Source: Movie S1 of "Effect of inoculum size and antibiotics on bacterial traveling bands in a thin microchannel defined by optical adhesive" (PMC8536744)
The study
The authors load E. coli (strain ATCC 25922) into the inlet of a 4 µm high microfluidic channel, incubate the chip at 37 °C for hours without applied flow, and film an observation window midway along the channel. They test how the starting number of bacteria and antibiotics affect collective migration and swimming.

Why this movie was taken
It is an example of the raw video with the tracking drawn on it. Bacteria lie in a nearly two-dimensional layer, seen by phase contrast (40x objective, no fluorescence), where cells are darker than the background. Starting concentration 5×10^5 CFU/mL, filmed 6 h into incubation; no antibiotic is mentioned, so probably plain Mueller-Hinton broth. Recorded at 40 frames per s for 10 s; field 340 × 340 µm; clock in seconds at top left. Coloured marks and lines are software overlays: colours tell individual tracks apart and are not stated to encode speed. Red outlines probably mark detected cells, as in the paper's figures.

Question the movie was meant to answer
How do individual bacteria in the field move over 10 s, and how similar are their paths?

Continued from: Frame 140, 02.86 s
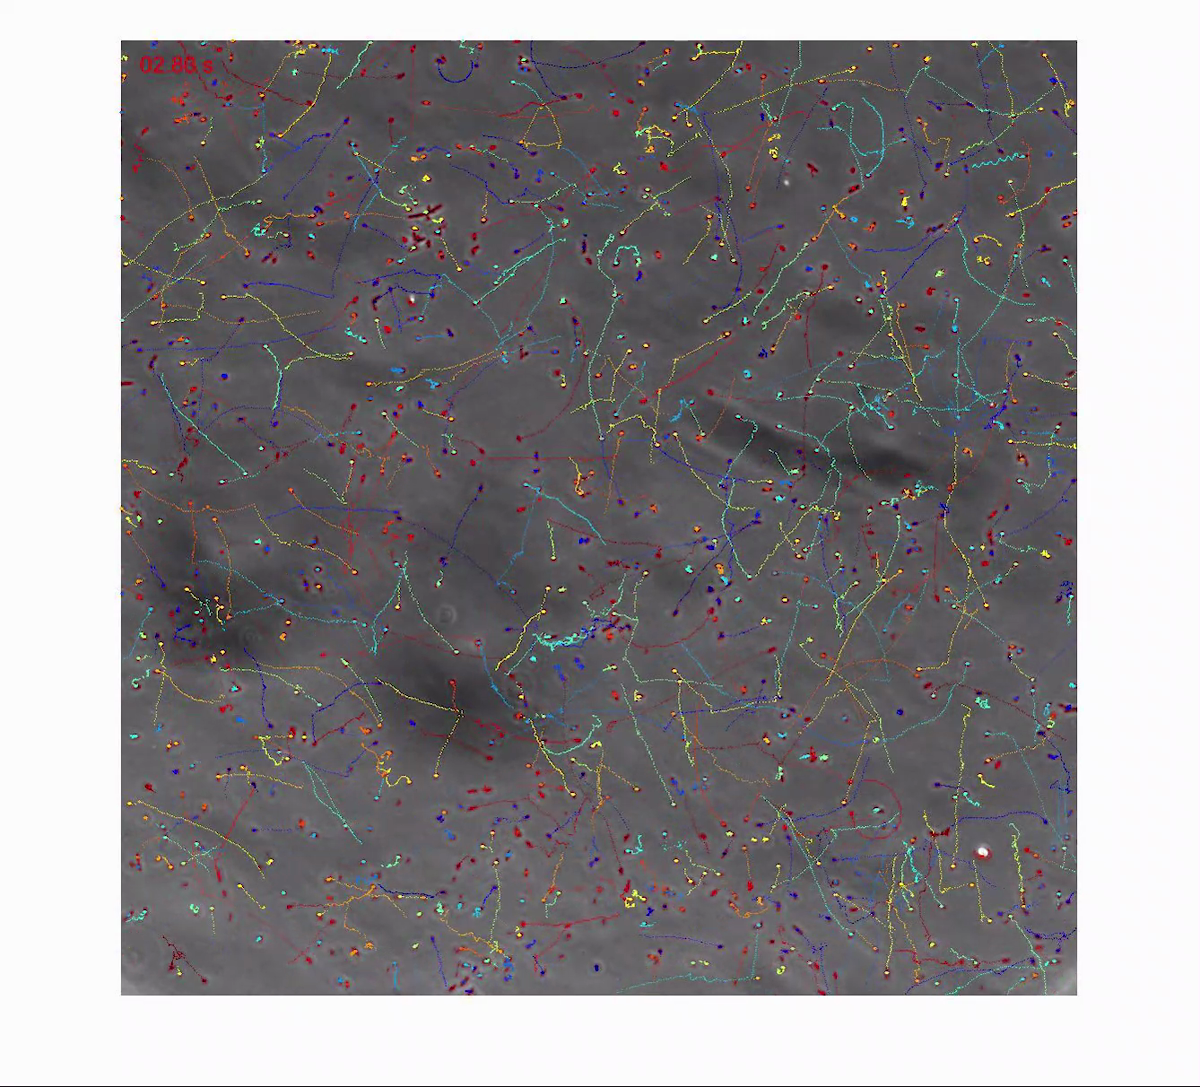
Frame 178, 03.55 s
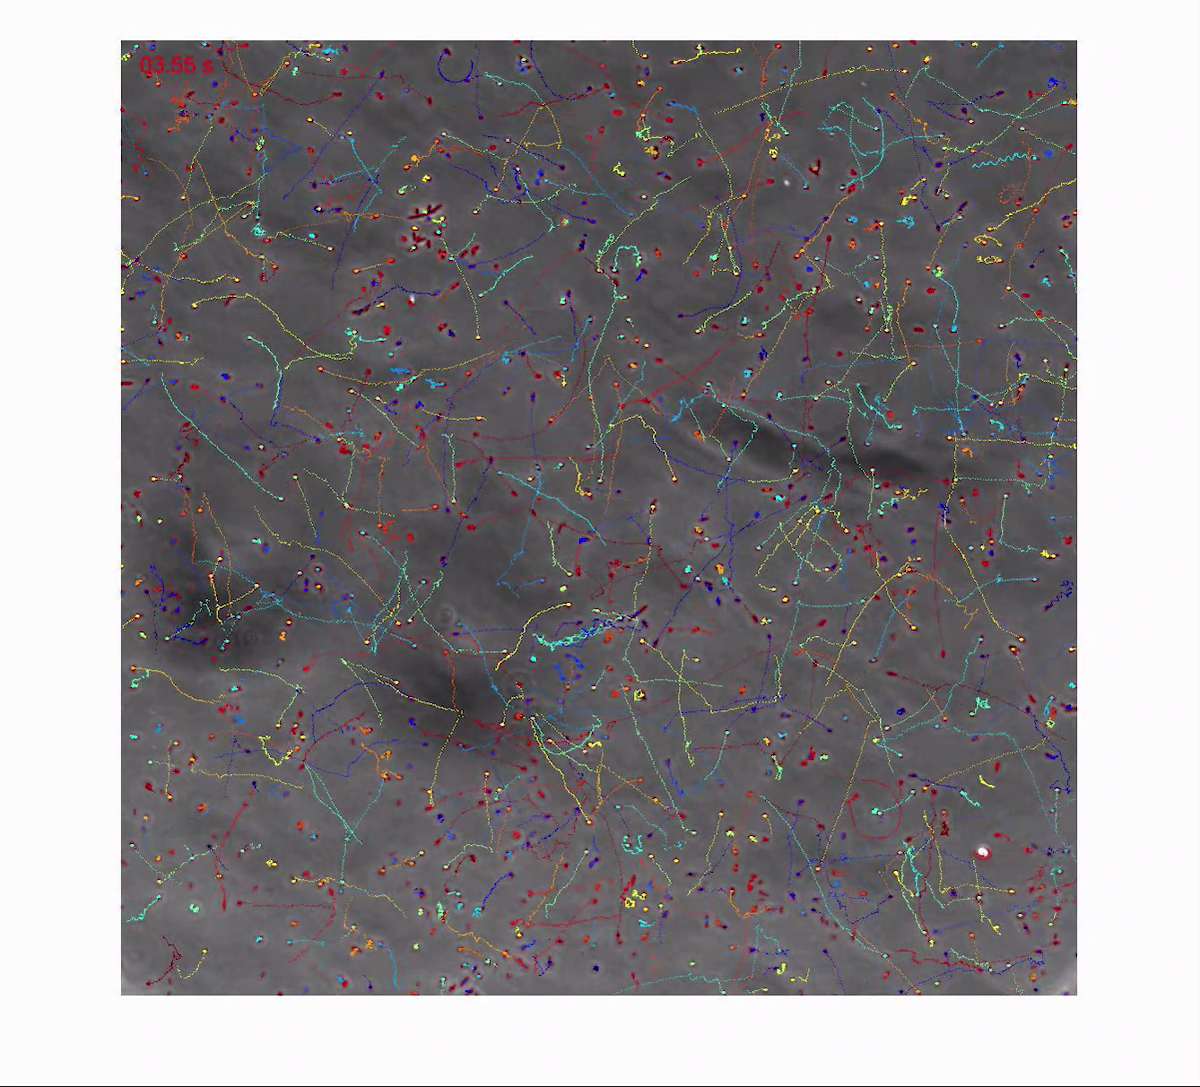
The swimming *E. coli* continue mixing in all directions, with some holding one run for most of this interval of 0.75 s. A cell near the left edge adds roughly 17 µm, while two on the right add about 20 µm, all nearly straight: about 22–28 µm/s. Their motors probably kept the flagella bundled throughout; runs last variable times, so near-second runs are expected.

The cell that left the dark patch downward keeps its heading for about 11 µm at near 27 µm/s, then stalls and its mark backs up about 5 µm, just as another cell comes alongside. A stop and reversal at full contact would fit a collision or a tumble, but a second label swap is equally possible.

A nearly closed loop about 20 µm across persists low on the right, the shape expected of wall-induced circling. Several paths cross below the dark streak, but neighbours diverge, so this is not collective motion. The clustered longer rods still do not travel.

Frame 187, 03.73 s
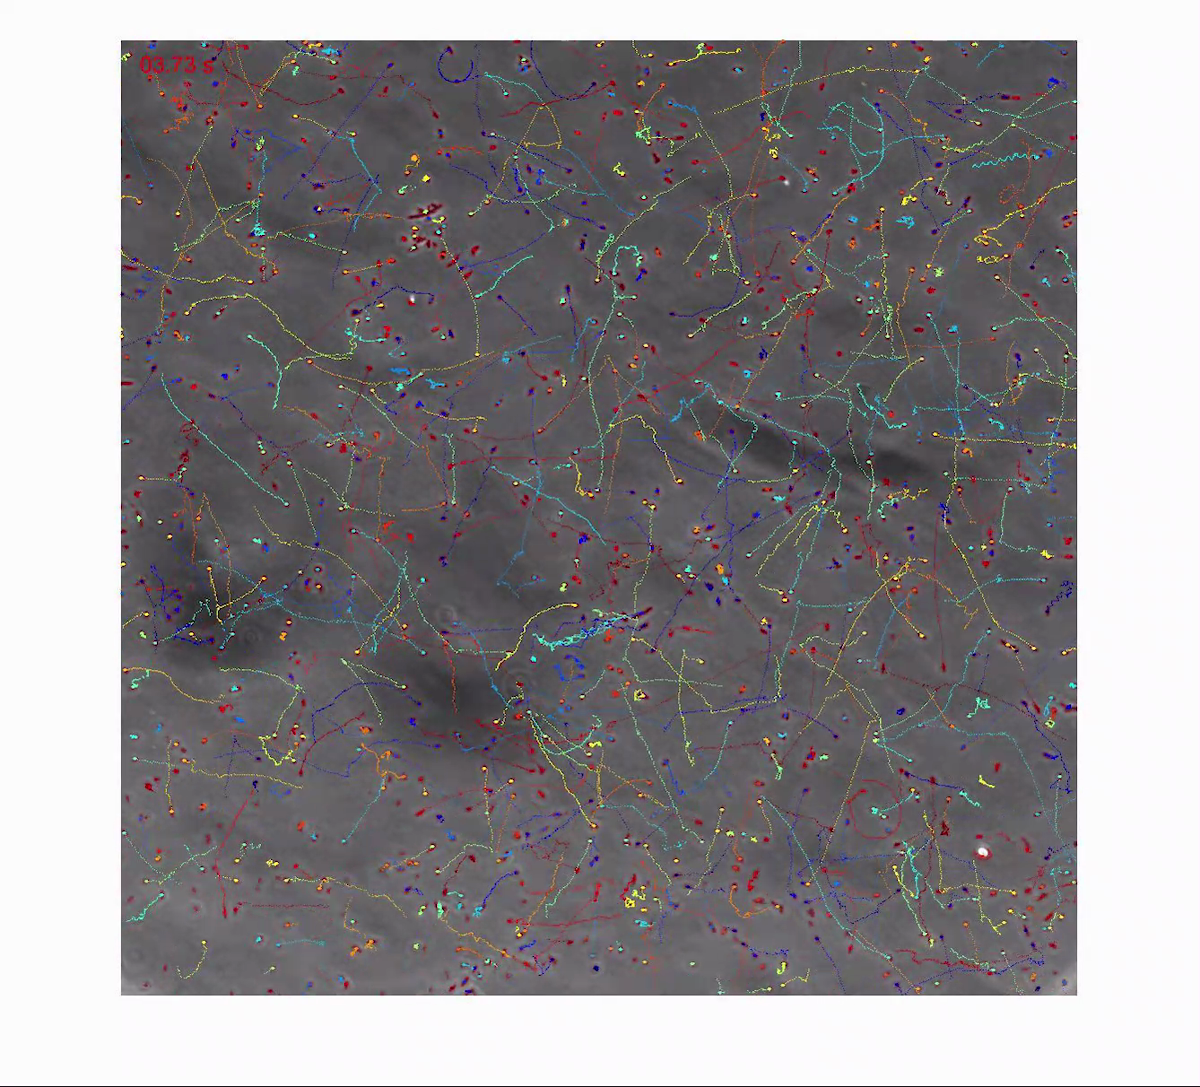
The swimming *E. coli* continue their separate runs, with no shared heading. In about 0.18 s, one cell below and to the right of the clustered rods advances roughly 6 µm down the field, while another in the upper right advances a similar distance the opposite way. At about 30–35 µm/s, these fast swimmers probably keep their flagella bundled throughout. Others add only 3–4 µm, consistent with slower swimming from differences in motor output, wall drag or brief loss of thrust.

A typical tumble would fit inside this interval, but small kinks cannot be separated reliably from location error. The track of the cell that stalled below the dark patch has vanished, so whether it resumed swimming cannot be told. Several other long tracks also disappear, probably through failed detection or linking. The clustered longer rods remain in place.

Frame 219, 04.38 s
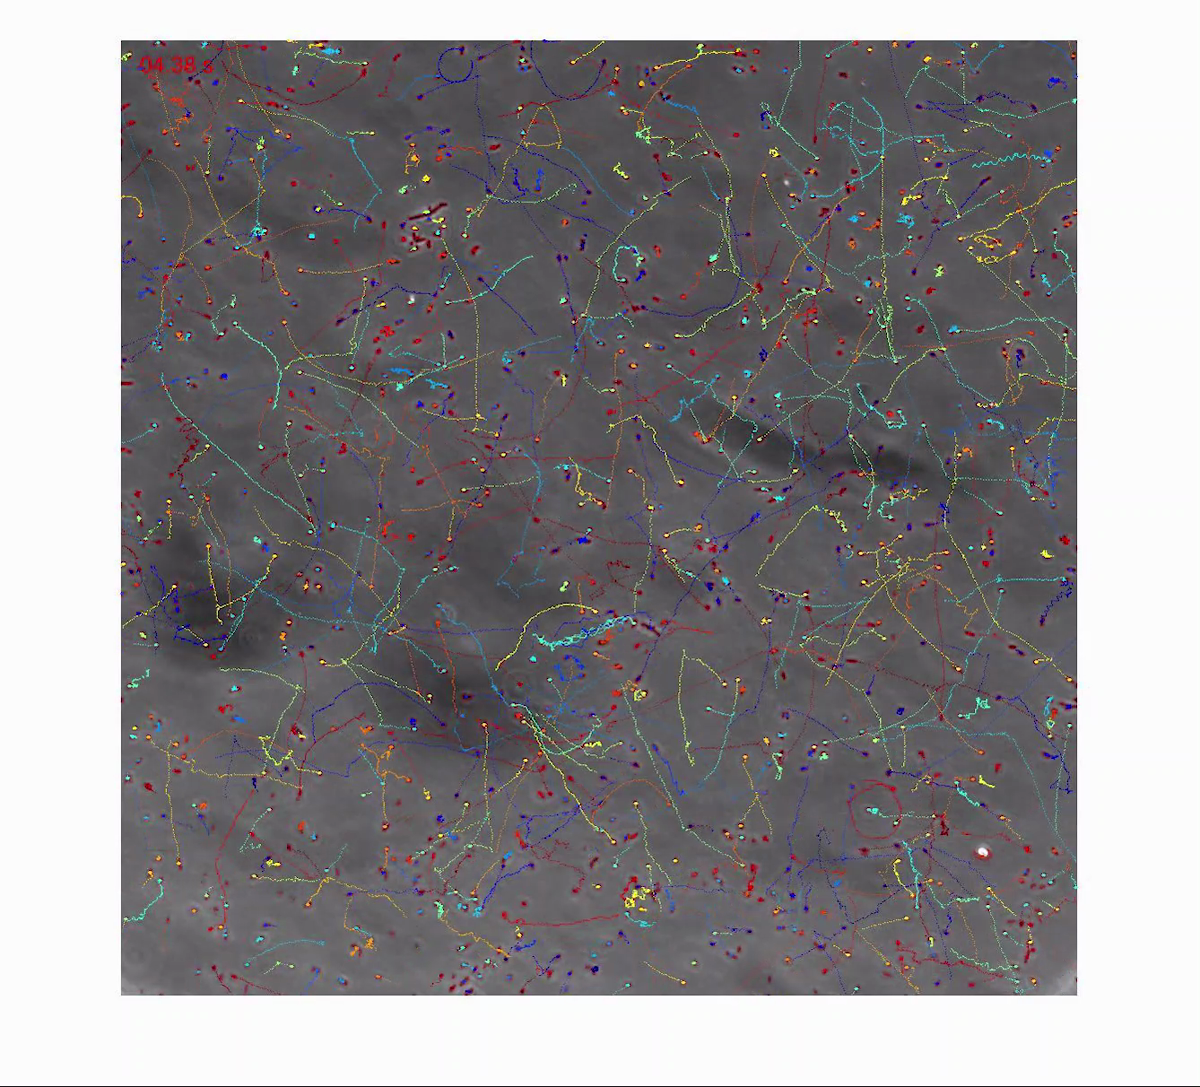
The swimming *E. coli* continue independent runs, and one cell near the top edge stands out by moving on an almost perfect arc. Since the first frame it has travelled clockwise around a circle about 12 µm across, and it has now covered nearly nine tenths of a lap, leaving a gap at the upper right. It goes only about 7 µm/s, a third of a typical swimmer's pace, and its rod-shaped body lies across the path, pointing toward the centre like a clock hand. A cell circling beside a wall under its own bundle normally points along its path. This one is more likely held to a fixed point, perhaps by a flagellum stuck to the wall, and swept around it by its motor; the filament itself cannot be seen.

By contrast, a cell near the left edge adds about 14 µm almost straight, around 21 µm/s. The upper-right cell with the wavy path adds about 5 µm, near 7 µm/s, much the same slow progress as before.

The fan of paths below the dark streak thins as tracks are lost, so it was not a stable migrating stream. The clustered longer rods remain in place, and no shared heading emerges.

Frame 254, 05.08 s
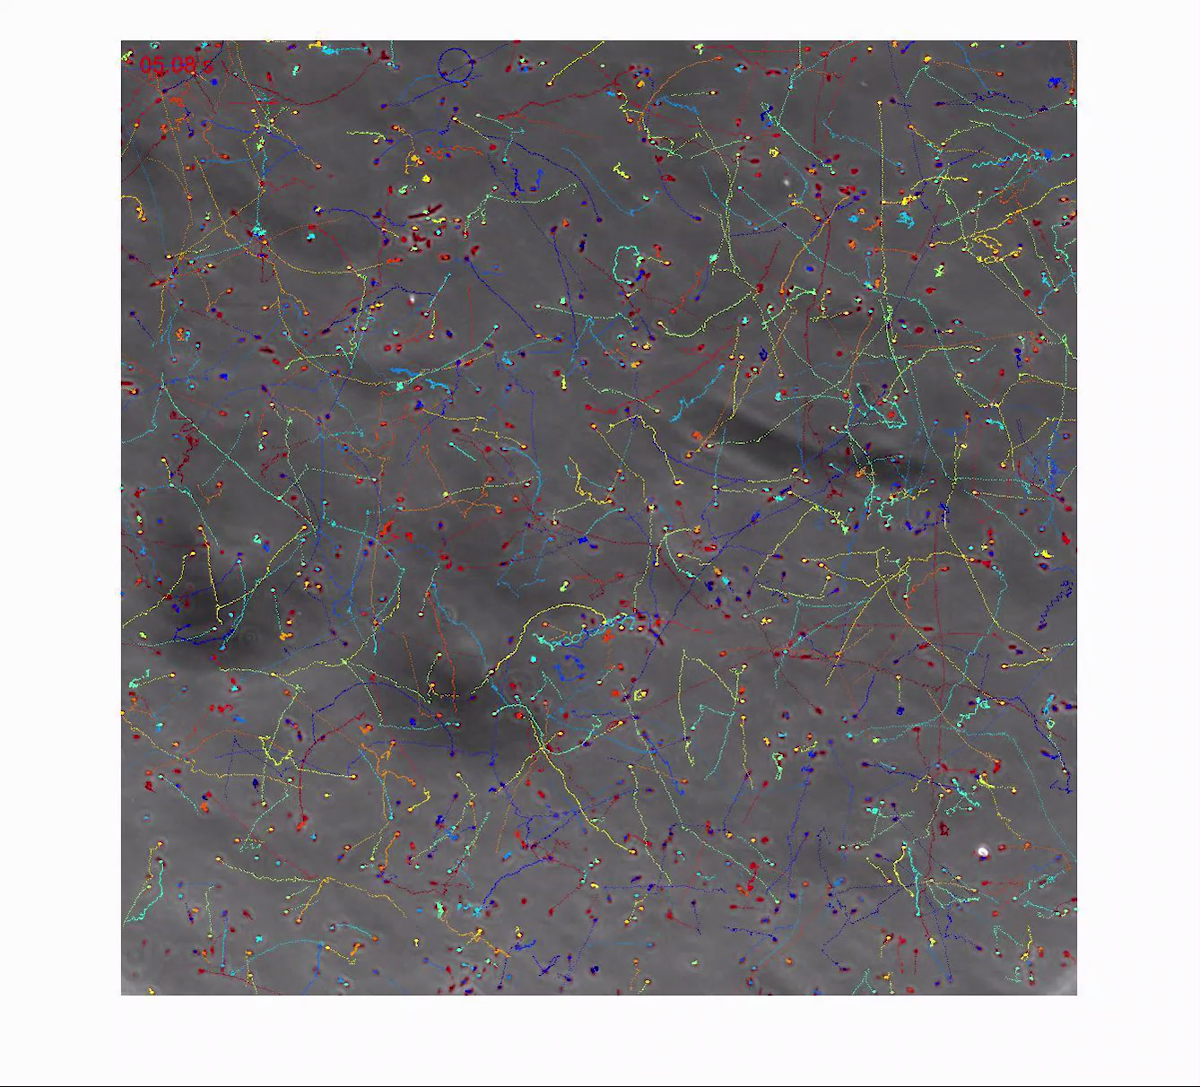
The swimming *E. coli* keep running and turning separately, while the cell near the top edge completes its first full lap. It passes its starting point at about 5.0 s and begins to retrace the same 12 µm circle, so the centre has not drifted and the motion has not reversed. That steadiness over 5 s fits a cell swung around a fixed attachment by a motor turning in one sense. Low on the right, the older loop has vanished, which could mean escape from the wall or simply a lost track.

The upper-right cell with the wavy path adds about 7 µm, roughly 10 µm/s, slightly faster than before, so it has neither stuck nor slowed. Beside the dark patch, the cell that drew the long smooth arc keeps bending clockwise but adds only about 6 µm, near 9 µm/s, and another cell's path now meets the start of that arc. To the right of the patch, one swimmer covers about 20 µm rightward (29 µm/s), while another below the patch runs about 14 µm toward the upper left (20 µm/s). Such different speeds and headings within the same 0.7 s argue against shared drift. The clustered longer rods remain in place.

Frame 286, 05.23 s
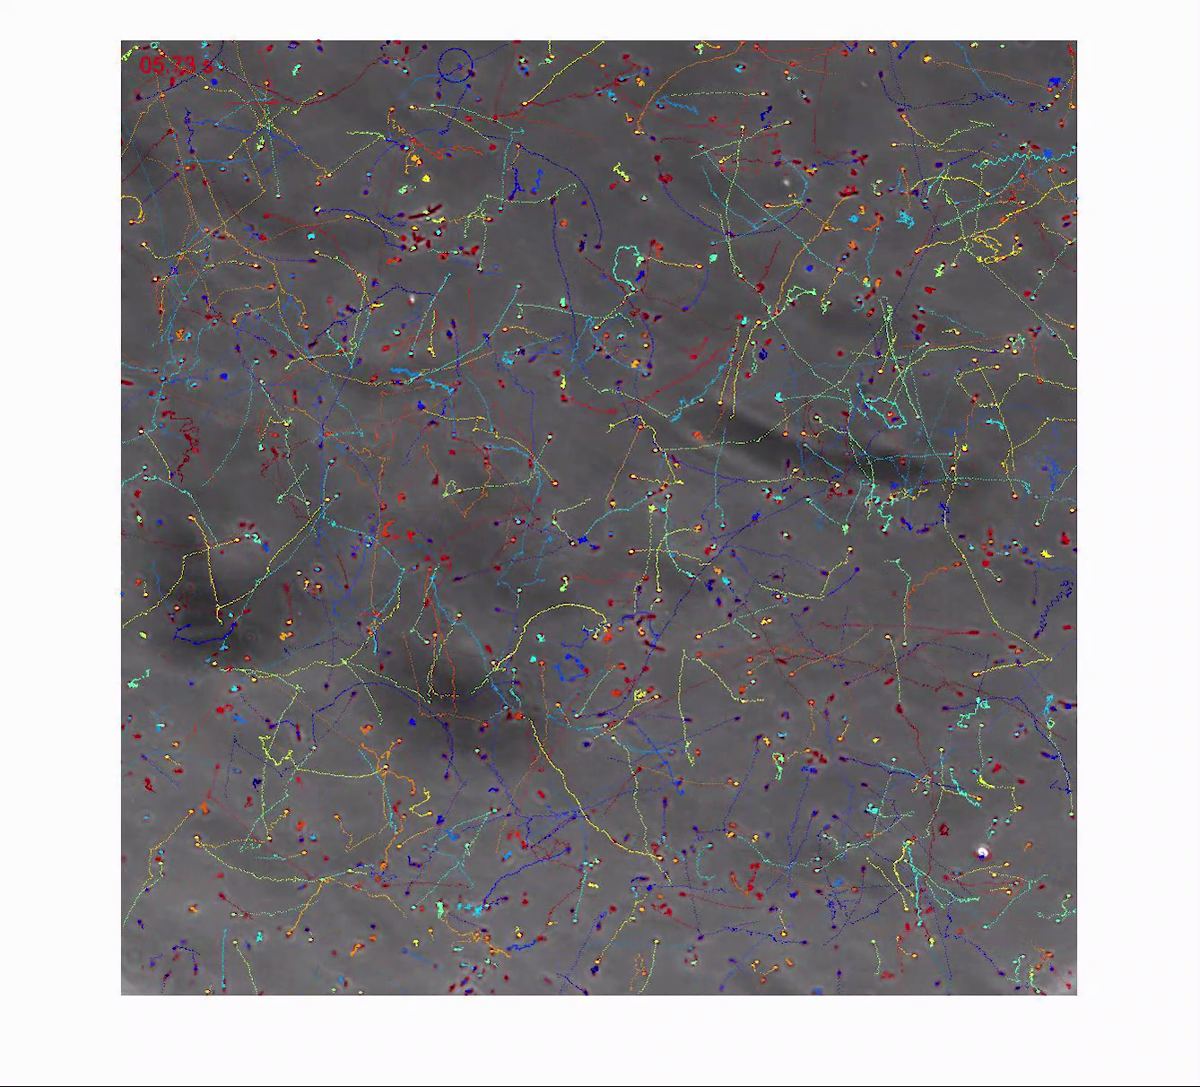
The swimming *E. coli* continue independent runs over about 0.65 s (the on-screen clock reads 05.73 s). Beside the left dark patch, one cell adds roughly 17 µm toward the upper right, while another near the top edge adds about 11 µm toward the left, both nearly straight. These advances imply about 26 and 18 µm/s. Their flagella probably stay bundled, with speed differences reflecting thrust or wall drag.

The circling cell near the top edge moves on about 40° clockwise into its second lap, on the same track and with its body still across the path, as expected if it is held at the centre. In contrast, the branching paths below the dark streak largely disappear, as does the long upward track through its right end, most likely through lost linkage. The clustered longer rods remain in place, and no shared heading emerges.

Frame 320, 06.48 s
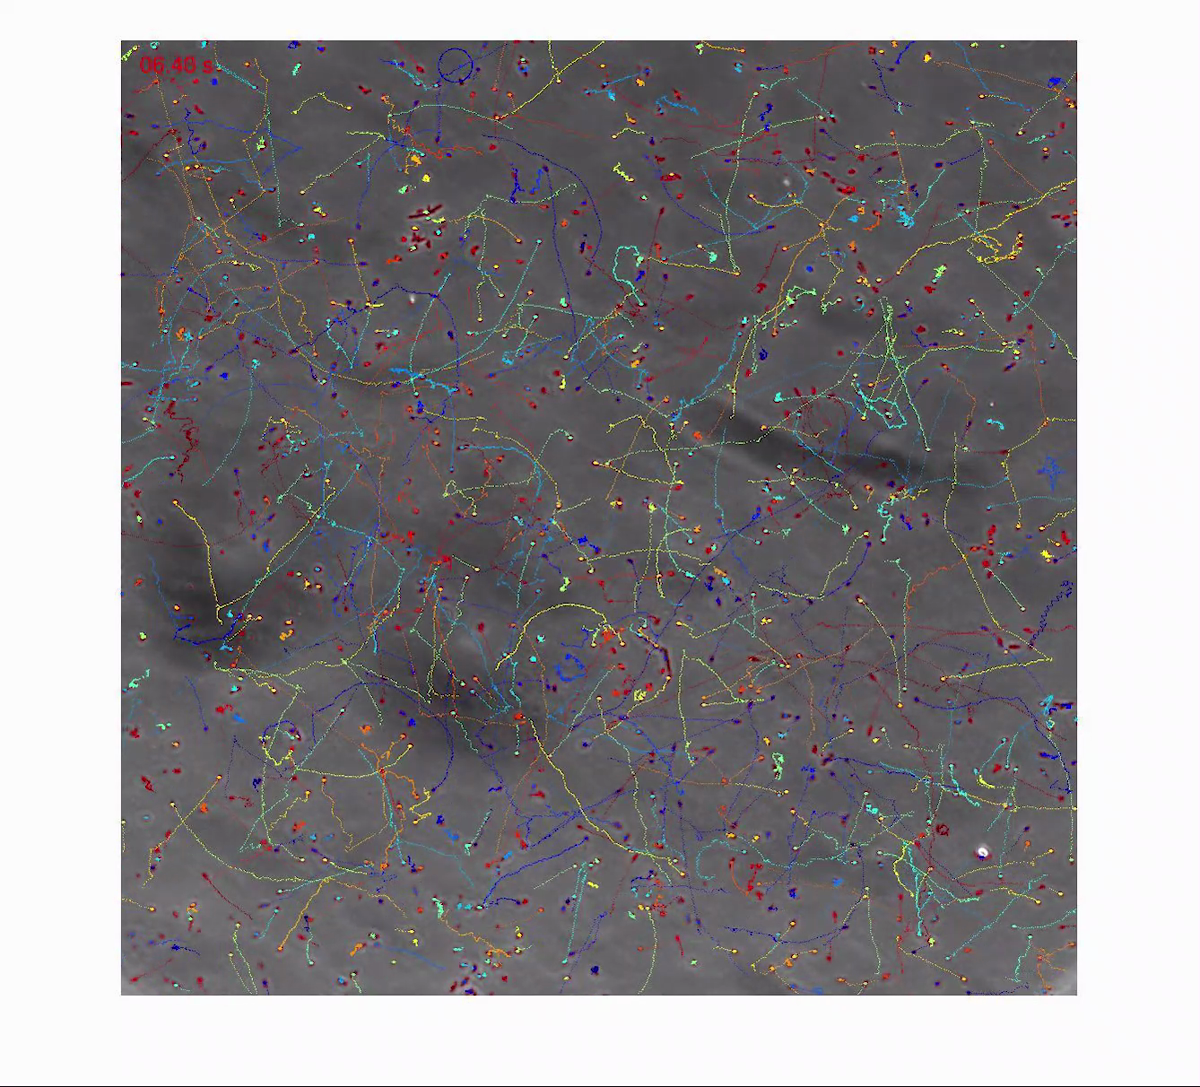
The swimming *E. coli* continue independent runs, and the spread of speeds persists. The on-screen clock reads about 06.40 s, so the interval is about 0.68 s. One cell at the lower right advances roughly 20 µm toward the left, about 30 µm/s and nearly straight. Another at the upper right also runs left, but covers only about 13 µm (19 µm/s), and the cell climbing along the left dark patch gains about 8 µm (12 µm/s). All three have bent earlier in their tracks, so they look like cells in fresh runs rather than drifting ones; differing thrust, wall drag or a pause to tumble could explain their speeds.

In the lower left, one swimmer adds about 11–12 µm while its path sweeps smoothly upward. A gradual bend without a kink fits uneven drag beside a wall better than a tumble.

The slow cell with the wavy path has reached the right edge and swum out of the field. The circling cell near the top edge has moved to the bottom of its circle, still clockwise. The clustered longer rods do not travel, and there is still no collective heading.

